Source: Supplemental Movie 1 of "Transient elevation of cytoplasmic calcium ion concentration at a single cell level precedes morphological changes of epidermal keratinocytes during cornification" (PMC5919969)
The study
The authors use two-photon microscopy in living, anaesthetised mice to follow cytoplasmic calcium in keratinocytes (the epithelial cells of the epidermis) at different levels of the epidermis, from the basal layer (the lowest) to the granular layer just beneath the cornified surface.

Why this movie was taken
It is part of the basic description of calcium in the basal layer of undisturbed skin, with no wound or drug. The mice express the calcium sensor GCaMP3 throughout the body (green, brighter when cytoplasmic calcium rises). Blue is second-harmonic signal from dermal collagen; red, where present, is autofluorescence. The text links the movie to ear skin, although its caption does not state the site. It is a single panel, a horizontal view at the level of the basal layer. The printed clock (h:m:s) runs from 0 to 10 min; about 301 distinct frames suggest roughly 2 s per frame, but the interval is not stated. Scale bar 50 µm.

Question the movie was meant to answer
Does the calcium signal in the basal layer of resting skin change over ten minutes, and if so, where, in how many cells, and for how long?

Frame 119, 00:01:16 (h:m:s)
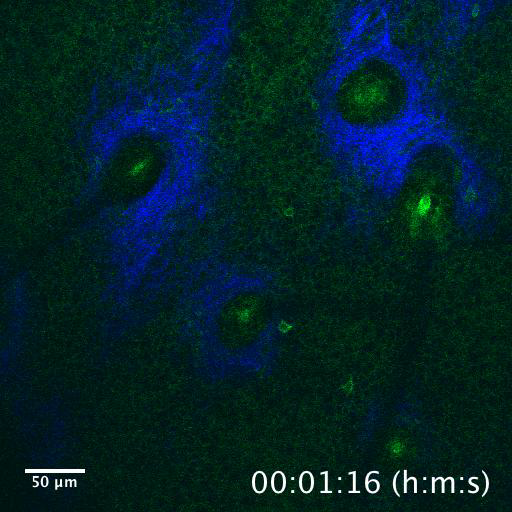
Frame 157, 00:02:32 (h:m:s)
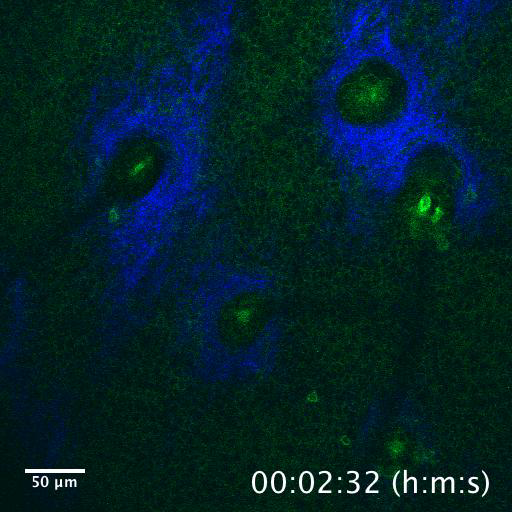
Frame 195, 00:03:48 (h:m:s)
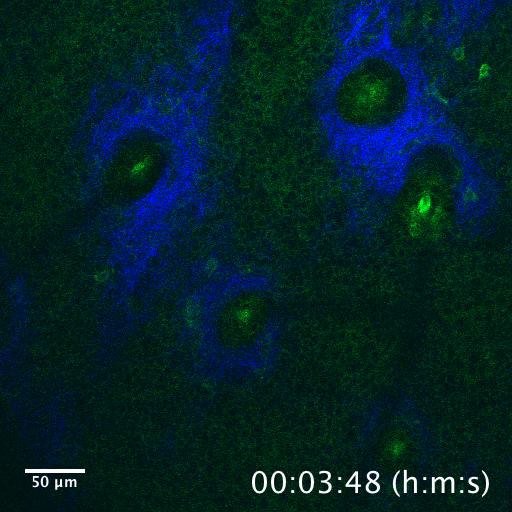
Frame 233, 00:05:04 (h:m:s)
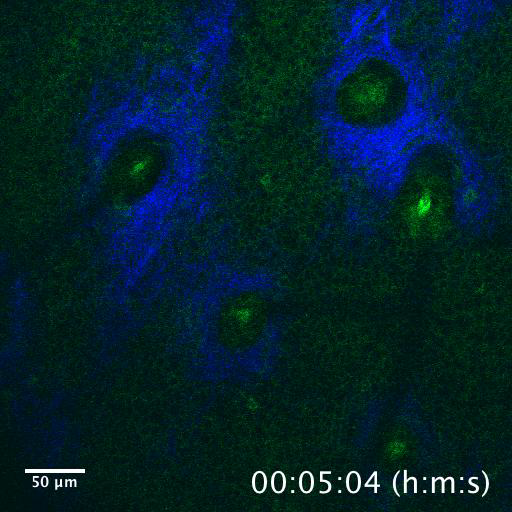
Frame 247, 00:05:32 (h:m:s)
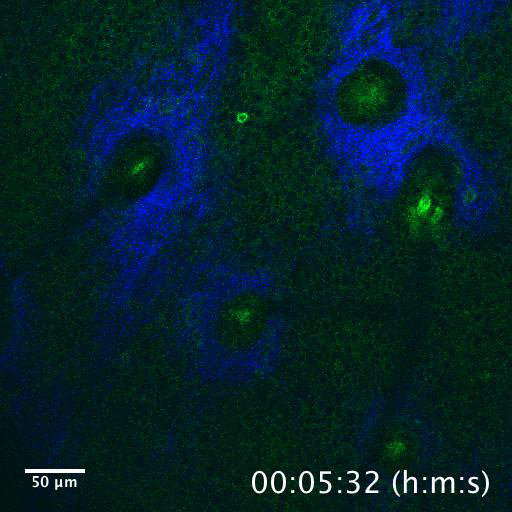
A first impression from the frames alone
One follicle site raises calcium about every 100 s, far more regularly than the surrounding epidermis. Seen: six peaks separated by about 104, 98, 86, 98 and 100 s, each a slow rise and fall lasting tens of seconds. The site also looks brighter again at 10:00, so a seventh rise may be starting. The adjacent core shows no such cycle, and four of the rises precede or straddle the first focal step. Basal cells of the sheet rise within about 2 s and rarely repeat. Established: store release and refilling can pace slow calcium oscillations. Inference: this is a distinct cell type or state, such as an outer root sheath, sebaceous duct, terminal Schwann or immune cell. The identity is unknown.

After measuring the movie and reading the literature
Slow calcium rhythms in hair follicle walls
In resting mouse ear skin, small patches in the walls of 2 of 7 hair follicles brightened and dimmed in calcium signal roughly every 80 to 100 seconds, whereas most nearby epidermal cells gave one brief flash in ten minutes.

First, what cannot be tested here: there is no calcium-independent reference, no depth stack, no cell label and no drug. Movement is addressed only indirectly, and identity and mechanism not at all.

Most basal keratinocytes in this resting skin flash briefly and once: 218 of 274 events had no repeat at the same place, median half-width 10 s. A cell-sized patch in the right-hand follicle's wall instead brightens about twofold six times, at intervals of 86-108 s and half-widths of 40-52 s, and is rising again at the end. The first reader's timing is right.

Its singularity is not. The opposite wall also gives six slow peaks, less evenly. Searched by one criterion, 6,120 tiles of Movie 1 contain just two clusters with five or more slow peaks, both in this follicle; four other follicles have none. In Movie 2 a crescent beside the shaft gives seven peaks, mean 82 s. Movie 5's follicle shows none. That makes 2 of 7 follicles, and 1 of 2 other movies able to test it.

Against movement: the Movie 1 core stays within 0.04 px at this period, collagen shows almost no cycle, and drift is under 0.2 px. For movement: the two walls begin in antiphase (r=-0.79), Movie 1 core area varies with the patch (r=-0.45), and Movie 2's core centroid moves vertically with it (r=-0.63, about 0.57 px). The antiphase turns to r=+0.52 later, which simple rocking would not do; the Movie 2 shift may be the crescent's own arm in the window. Red follows green only as bleed-through would.

Against strict clockwork: only 1 of 3 wall patches has CV below 0.1. The others, 0.15 and 0.17, are compatible at 2-11% with random repeats after a dead time. Against a follicle-only property: Movie 2 also has interfollicular cells with three or four slow peaks, and Movie 5 one.

The reading kept is therefore narrow: slow, repeated calcium rises in wall patches of 2 of 7 follicles, one strikingly regular. Keratinocyte identity is an inference; store refilling is untested.

The source paper, whose basal-layer figures and supplement were examined, reports repeat spikes, follicular spikes and follicle-origin waves every 140 s, but no slow single-patch rhythm. The 2023 mouse study has repeatedly spiking basal cells. What remains new is the slow form and its place in the follicle wall. A survey of many follicles with cell-restricted sensors, depth stacks and a red reference would settle it.

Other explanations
(1) Rocking or focus cycling, about 15%. For: opposite walls antiphase in the first 330 s (r=-0.79, no circular shift was as negative); Movie 2 core vertical centroid r=-0.63; Movie 1 core area r=-0.45. Against: antiphase is lost over the whole run (r=-0.17, shift test P=0.24) and becomes r=+0.52 after 360 s; Movie 1 core position is still; Movie 2 core brightness r=0.17, collagen 0.13, horizontal centroid r=0.04. The Movie 2 vertical shift may come from the crescent's upper arm entering the measuring window (inference, not separated).
(2) Calcium-independent fluorescence, about 3%. Red follows green (r=0.85), but its slope (0.082) is within the 0.038-0.213 range of 915 other spiking blocks, as bleed-through gives.
(3) Other cell type (terminal Schwann, immune, sebaceous duct): 25-30% as identity; GCaMP3 is systemic, so not excluded.
(4) Heating plate, breathing or laser effect, about 7%. The field is flat and patches have different periods, but local laser heating of hair is untested; the source power test concerns basal spikes.
(5) Upper tail of the paper's repeat-spiking cells, about 25%. Movie 2 has interfollicular clusters with 3-4 slow peaks, one at 42, 188, 324, 448 s, so slow repeats are not confined to follicles.

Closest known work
Nearest: PMC5919969 (opened, the source): repeat spiking in some cells, follicular spikes, follicle-origin waves about every 140 s. Left as new: 40-52 s rises in single wall patches at 80-100 s spacing, without a spreading wave. PMC10140546 (opened, matched passages only): mouse basal layer, 2 s sampling for 30 min, single cells and clusters spiking repeatedly, plus rare waves; follicle infundibula serve as landmarks; no slow follicle-wall rhythm in passages read. PMC10610912 (opened, matched passages): cultured human outer root sheath, touch-evoked signalling, not spontaneous. PMC10847425, PMC6226291: search abstracts only, identity leads.

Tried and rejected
Coupled-antiphase walls: rejected as a stable relation. Uniqueness of the site: rejected, second wall patch found. Follicle-only slow repeats: rejected in Movie 2, where 76 tiles have 3 or more slow peaks, many interfollicular; of its 2 clusters with 5 or more, one is the follicle and one an edge cell at (3,312), about 40 px from it. Movie 5 spectral maximum at (405,267): three peaks at about 384, 474, 576 s after 6 s sampling, away from the follicle, so another slow repeater outside a follicle. Drift, collagen and core position: no cycle in Movie 1; the exceptions (core area, left rim, Movie 2 vertical centroid) are reported. Event finder in a check suits brief spikes and does not capture the slow site.

